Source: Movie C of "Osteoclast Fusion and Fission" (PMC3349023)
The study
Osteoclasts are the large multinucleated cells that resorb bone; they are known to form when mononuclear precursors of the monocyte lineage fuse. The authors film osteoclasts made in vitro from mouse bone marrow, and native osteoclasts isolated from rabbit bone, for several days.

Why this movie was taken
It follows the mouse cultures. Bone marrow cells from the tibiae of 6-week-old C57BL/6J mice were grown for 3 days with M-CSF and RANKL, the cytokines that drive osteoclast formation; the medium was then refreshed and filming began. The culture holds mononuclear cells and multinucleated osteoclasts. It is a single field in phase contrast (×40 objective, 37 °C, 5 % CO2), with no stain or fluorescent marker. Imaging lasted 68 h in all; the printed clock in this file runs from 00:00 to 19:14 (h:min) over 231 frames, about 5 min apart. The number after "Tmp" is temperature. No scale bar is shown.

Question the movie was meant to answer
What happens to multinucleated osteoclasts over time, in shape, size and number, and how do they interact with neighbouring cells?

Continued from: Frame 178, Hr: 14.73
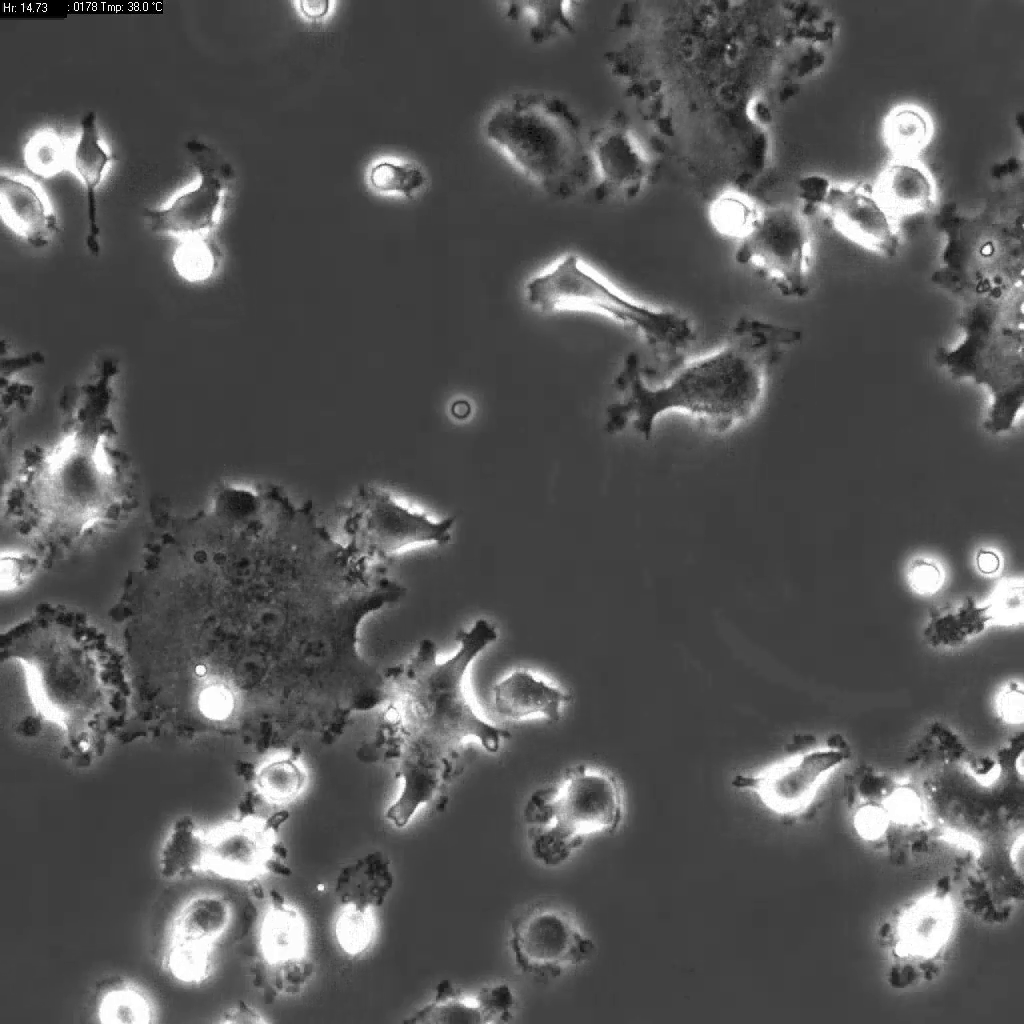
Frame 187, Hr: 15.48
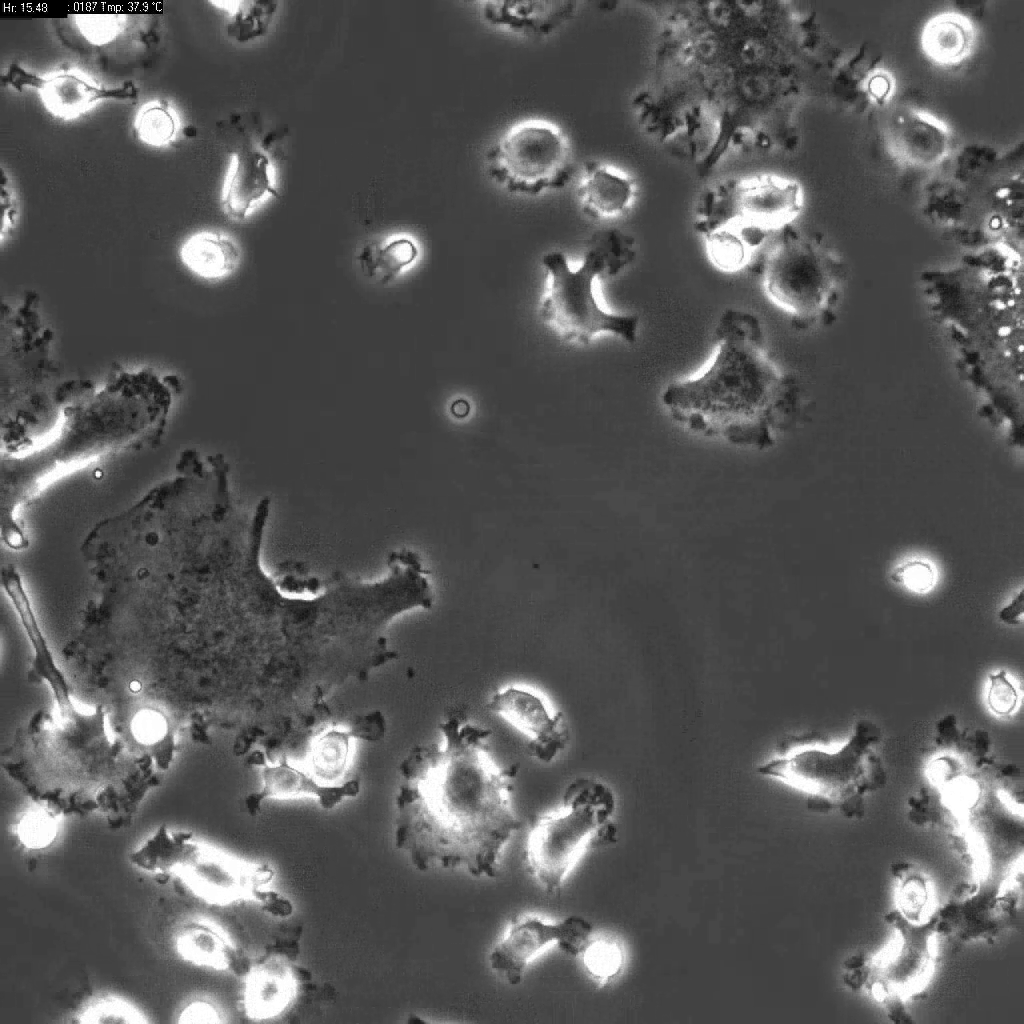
The mid-field osteoclast probably takes in the small cell at its upper right, its first fusion in this series with a seemingly mononuclear precursor of this size. That cell presses on the ruffling margin for about 10 minutes, then within 5 minutes shows as a body with a bright crescent inside the osteoclast's margin. Over the next 10 to 15 minutes its outline and halo disappear into the sheet, and no cell is seen leaving. A dark, round nucleus lies in the sheet just where it vanished, a place that held none before, and stays there beneath the notch. Membrane merger followed by cortical remodelling fits better than simple overlap, though phase contrast cannot exclude a flattened cell over or under the osteoclast.

The osteoclast then extends a ruffling arm to the right while a deep notch cuts in where the small cell disappeared, probably through actomyosin contraction between protruding corners.

Other contacts end without fusion. The star-shaped neighbour stretches away and re-spreads as a separate disc. The flat cell on the left slides along the osteoclast's border, then moves down, trailing a long straight tail. Two cells above part intact after about half an hour.

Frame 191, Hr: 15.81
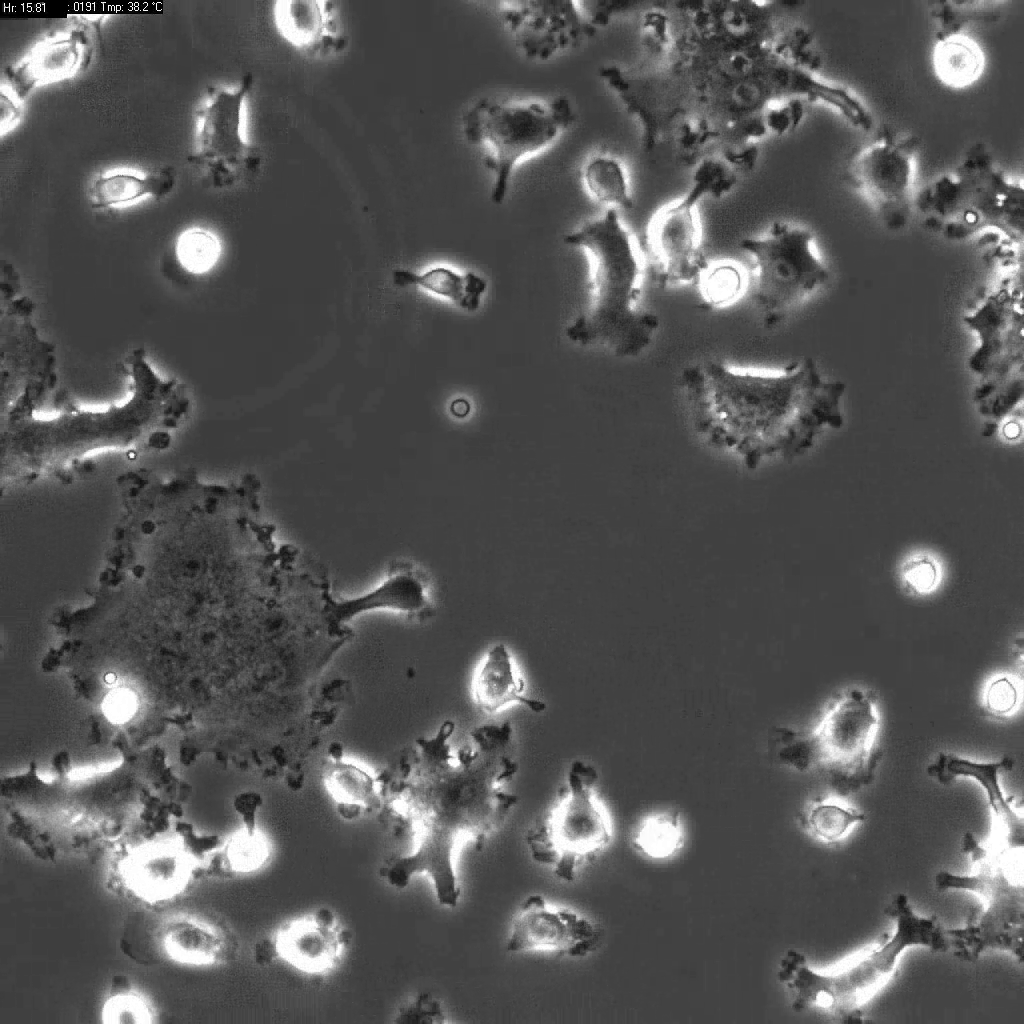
The mid-field osteoclast heals its notch and again compacts into a broad sheet. Ruffles fill the gap within about 10 minutes, probably as Arp2/3-driven protrusion resumes where contraction had held the edge in. Its right arm narrows to a stalk over the same time, lengthens slightly, then shortens in the last 5 minutes into a bulbous tip. That suggests retraction rather than fission, but the stalk remains attached. Nuclei lie scattered through the main body, and none is evident in the tip.

No small cell re-emerges from the sheet, and the nucleus that appeared where it vanished now lies beside the others and moves with them, apparently as the sixth. That strengthens the proposed fusion, though only a cytoplasmic label could settle it. The bright rounded cell also stays put, unmerged.

Contacts elsewhere remain selective. The lower-left flat cell reels in its long tail within about 10 minutes and presses ruffles against the osteoclast, yet their border persists. Two small cells at the lower right separate and leave intact. The nucleus-rich osteoclast near the upper edge withdraws its lower tail and later extends a sideways arm, so it too reverses polarity without dividing.

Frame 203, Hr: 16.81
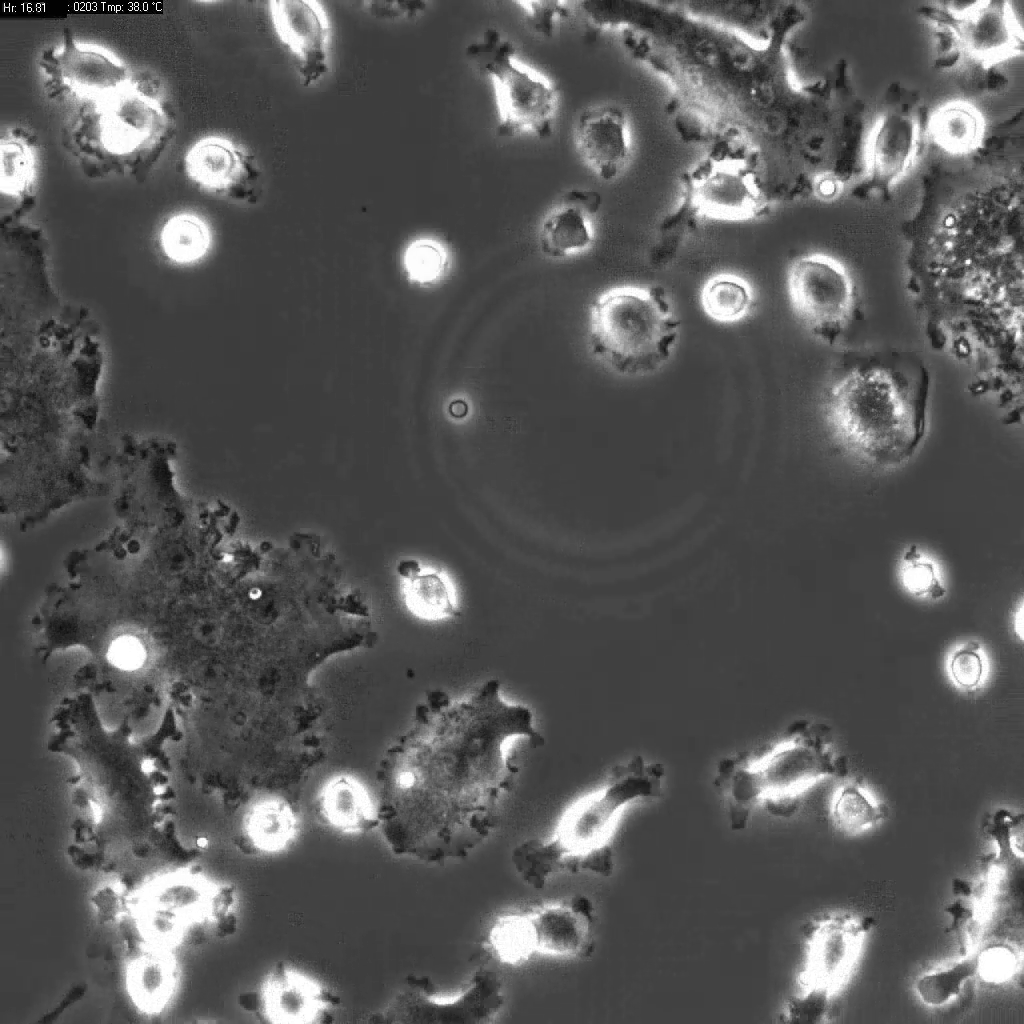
The mid-field osteoclast settles the question of its right arm: the stalk and bulbous tip retract into the body within about 20 minutes and nothing is left behind, so this was not fission. Ruffles then rebuild that flank while actomyosin probably draws the margin in between corners. Several nucleolated nuclei remain spread through the sheet.

At the field edge above, the strap osteoclast's long, straight arm has become continuous with a broad sheet and is reeled into it after about 30 minutes. A separate large cell had been lying beside the strap there, so the two may have fused; most of that contact is out of view, and spreading of the strap's own hidden body is the alternative. The big osteoclast pushes a lobe toward this sheet and at the end their ruffles touch. With no neck or transfer of contents, this is so far only contact.

Other contacts remain selective. The lower-left flat cell stretches along the big cell with a traceable border, and a small cell brushes its right corner, then parts intact. The bright rounded cell stays unmerged. The star-shaped neighbour draws in its arms within about 20 minutes, re-spreads as a disc and then elongates, again without dividing.

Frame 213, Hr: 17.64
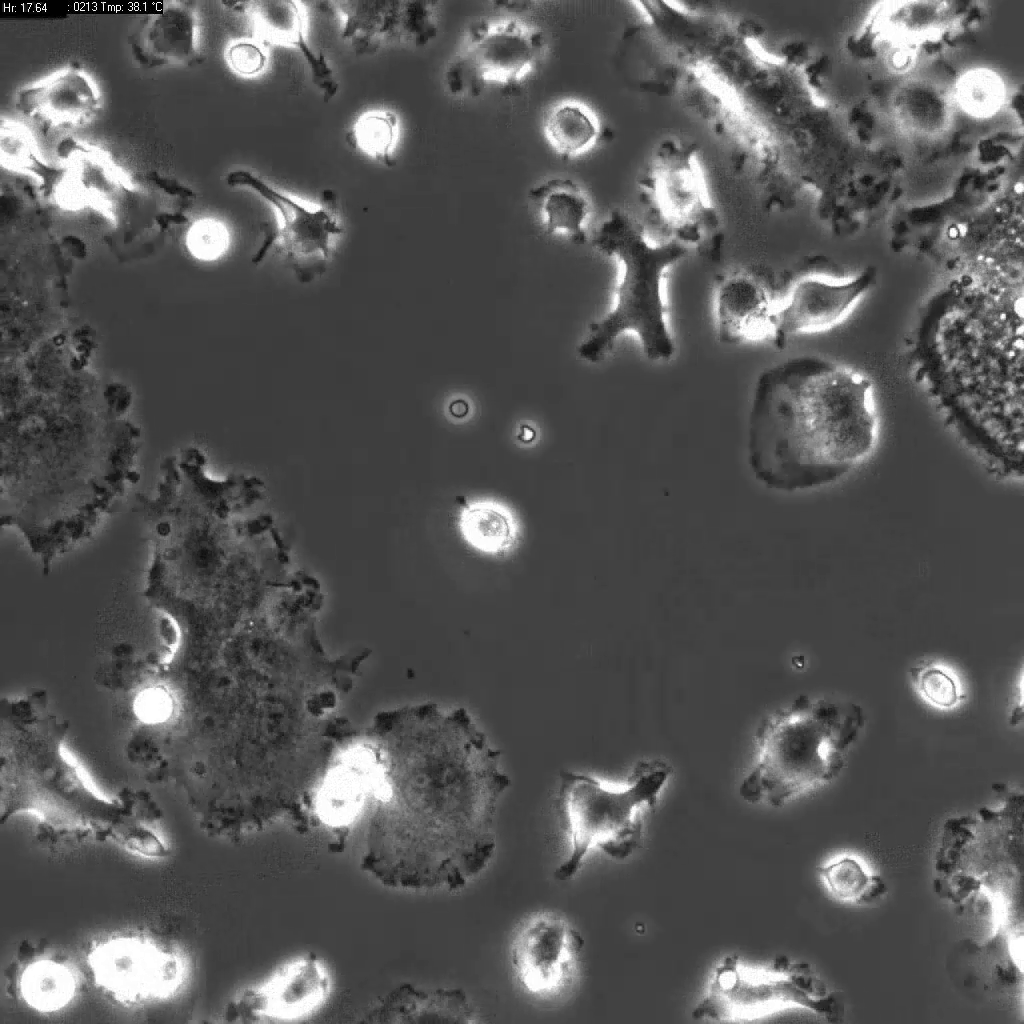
The mid-field osteoclast stays one cell, and most of its contacts come apart. The osteoclast at the field edge above, whose ruffles had just touched it, draws clear within about 10 minutes and a gap persists, so they had only been closely apposed. The lower-left flat cell also peels off, stretching a long tail that later shortens as it moves away. Traction from its far end probably broke adhesions that had never become a fusion pore.

The big cell's left side briefly becomes an arm, which thins and retracts within about 40 minutes, leaving a concave flank. Actomyosin probably reels it in, and nothing is left behind. Nucleoli remain dispersed through the body. The bright rounded cell now lies at that margin, halo intact, which weakens the engulfment idea.

At the lower right, the star-shaped neighbour withdraws its arm, re-spreads and shows apparently two nuclei. It now nears the big cell, with two rounded cells lodged between them; the borders remain distinct, so no fusion is evident.

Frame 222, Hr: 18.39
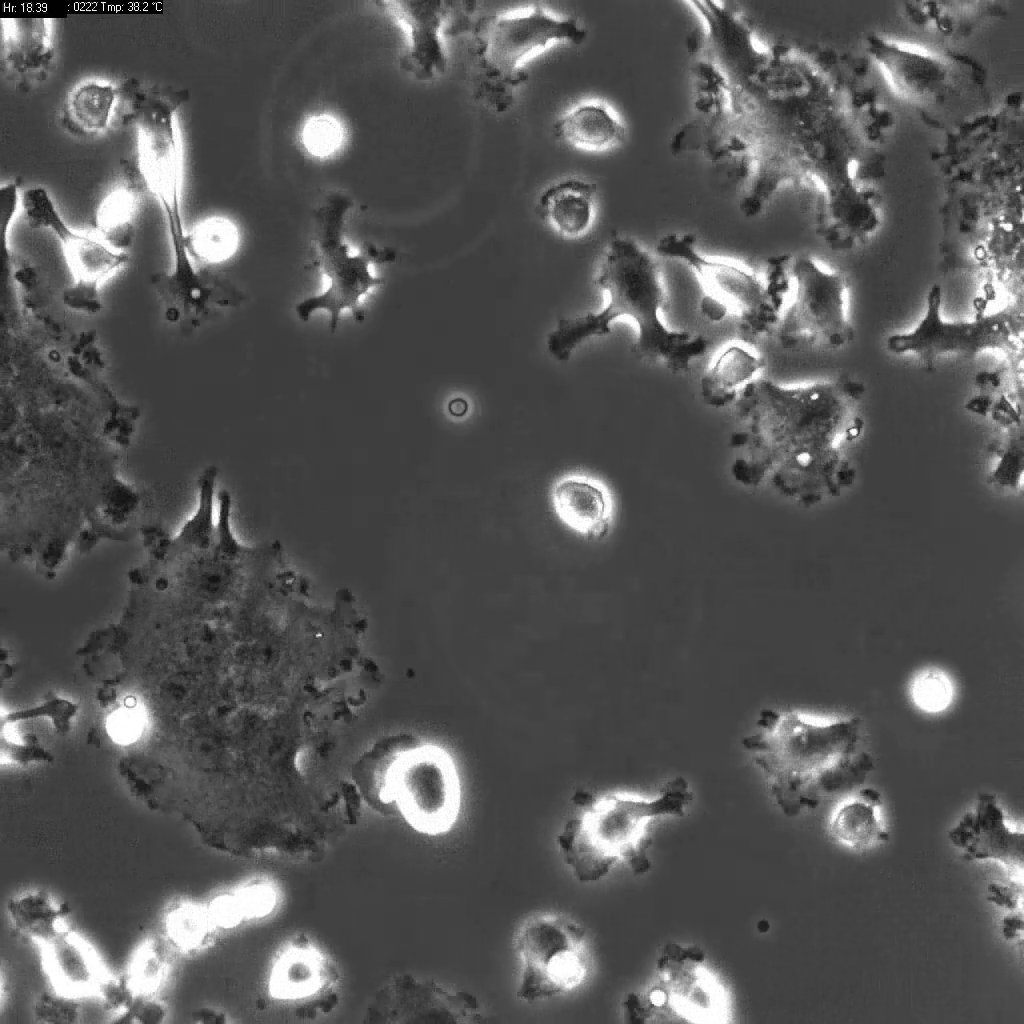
The binucleate neighbour rounds up instead of fusing with the mid-field osteoclast. The rounded cells between them leave within about 10 minutes, but the neighbour stays flat and separate, its two nuclei clear, for roughly half an hour. It then narrows to a half-moon and, in the last 5 minutes, becomes a thick, bright-haloed body with a small remaining skirt. Such fast, nearly symmetrical rounding suggests loss of adhesions with tightening of the cortex by actomyosin. Entry into mitosis, simple detachment and early death could all begin this way; no blebbing or fragmentation is visible, and earlier rounded cells re-spread, so the outcome is open.

The mid-field osteoclast refills its concave left flank within about 10 minutes. Its upper end draws into an arm reaching toward the left-edge osteoclast, which later shortens, leaving two slender peaks without visible fusion or fission. Ruffling elsewhere broadens the body, with nucleoli scattered through it and the bright rounded cell still at its margin.

The nucleus-rich osteoclast at the right edge pulls in its rounded front and leaves a forked arm, mostly within the last 25 minutes, again probably contraction between persisting adhesions.

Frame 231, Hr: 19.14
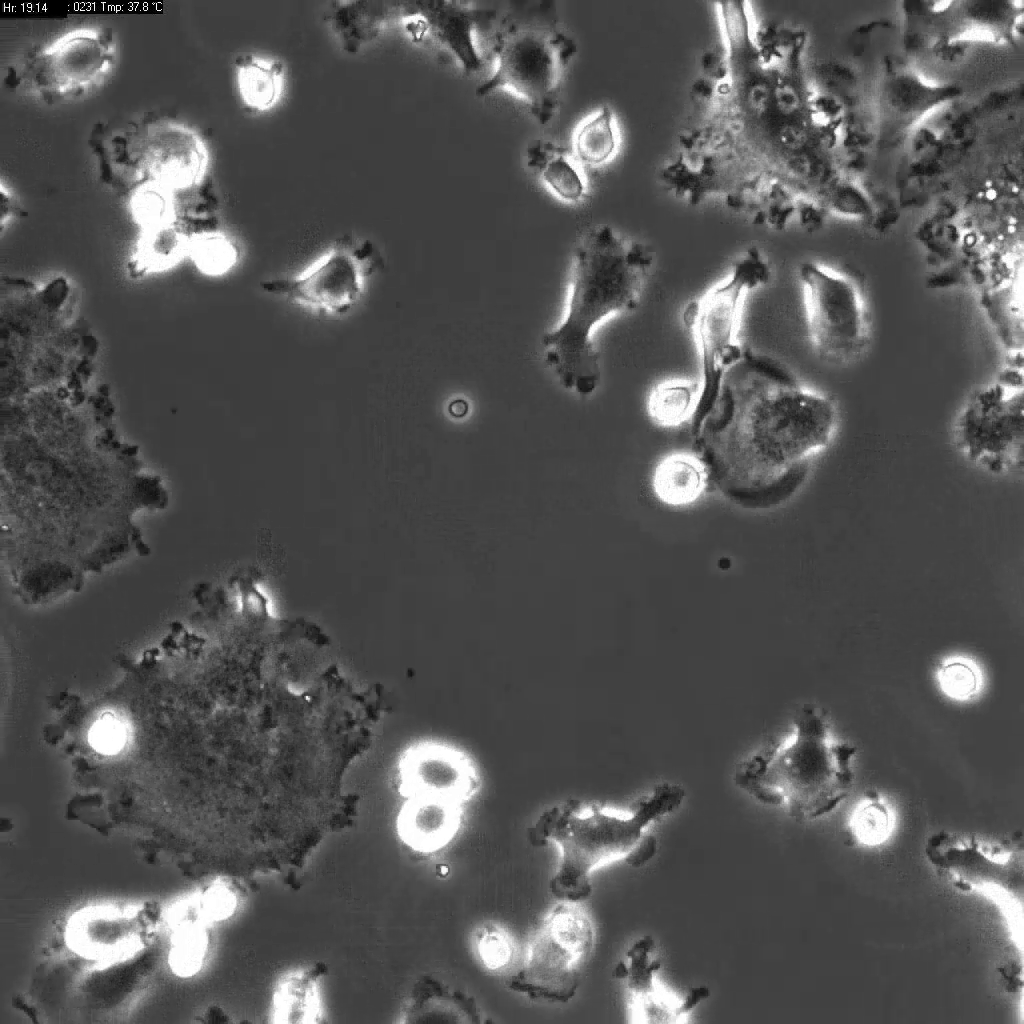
The binucleate neighbour divides, so its rounding was probably mitotic. It detaches into a smooth, bright-haloed sphere, stays round and constant in size for roughly 25 minutes, then within about 5 minutes becomes two similar bodies that remain side by side, still rounded. Probably RhoA and myosin II tightened the cortex and then the cleavage furrow. The sphere is roughly a third wider than the mononuclear cell that divided near 5 h, as expected for a cell with extra genome. In RANKL-treated mouse cultures, binucleate cells left by incomplete cytokinesis can re-enter mitosis, and some then complete division (PMC4751386), so a cycling precursor is a likelier identity than a mature osteoclast. Chromosomes are not visible, so this remains a guess.

The mid-field osteoclast does not divide. Its two peaks give way to a forked arm, then a long knobbed stalk, which retracts in the last 10 minutes as the body spreads into a broad disc under the still-haloed rounded cell.

On the right, a small cell lays a process along a flat osteoclast-like cell as the latter fans out smooth, curved lamellae, but their border persists. The nucleus-rich osteoclasts above now almost touch; no fusion is evident by the end.

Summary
M-CSF and RANKL produce a mixed culture of dividing precursors and multinucleated osteoclasts, and the osteoclasts behave as dynamic, crawling sheets. By 1.66 h most cells re-adhered and flattened, exposing several nuclei in some. Osteoclasts then alternated between discs, straps and many-armed shapes, probably because actin-driven ruffles protruded while actomyosin contracted unattached margins.

By 4.66 h the binucleate mid-field osteoclast had joined a small rounded cell and been drawn away from it on a tether, which snapped about 3.5 h after it formed, shortly after 7.57 h. The osteoclast kept its own two nuclei. An osteoclast at the upper edge did much the same, joining a small cell soon after 6.41 h and parting soon after 7.57 h. The mid-field cell then grew by probable fusions: with a flat cell itself probably formed from two precursors (four nuclei), an elongated cell (five, by 11.65 h) and a small cell (apparently six, by 15.81 h). From 12.73 h its waists, stalks and arms refilled or retracted without splitting. Most contacts ended without fusion. A binucleate neighbour rounded up and became two bodies by 19.14 h.

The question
The movie answers this partly. Multinucleated osteoclasts repeatedly change shape, enlarge by probable fusion, and can lose parts through long tethers. The 6.41 h frame shows the two tethered masses; 12.73 h the large cell after two probable fusions; 15.48 h its notch and arm; 19.14 h the cell whole again. Neighbour contact is frequent but usually brief or non-productive.

Physical separation is clear; fission of an osteoclast with its own nuclei is not shown. In both tether events the part that left was the end where a neighbour had just joined. Net number cannot be judged: cells cross the field edges, nuclei often blur, and this file covers only 19 of 68 h. I saw no clear osteoclast death.

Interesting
Separation twice followed a recent junction, so some apparent fission may be reversal of incomplete fusion. Fission of osteoclasts into osteomorphs is reported in vivo (PMC7938889), so true fission remains possible. I am confident of the sequence, not of membrane continuity. Two cytoplasmic labels plus H2B would show whether contents mixed and whose nuclei left.

A binucleate adherent cell divided (18.39–19.14 h), although osteoclasts are generally considered post-mitotic. Binucleate precursors left by incomplete cytokinesis can complete a later division (PMC4751386), which would explain it. I am confident of the two nuclei and two bodies, less of cell type. H2B and FUCCI reporters, then TRAP staining, would test this.

Fusion was selective but not fixed: the droplet-marked cell moved off at 7.57 h and fused hours later. Heterogeneity between partners has been proposed to govern fusion (PMC4048669); here it may also change with time, which is a guess. Labelled cells carrying a DC-STAMP reporter would test it. Narrow bridges also had opposite fates, one snapping and one widening at 10.32 h; laser cutting or brief blebbistatin treatment would test whether tension decides.

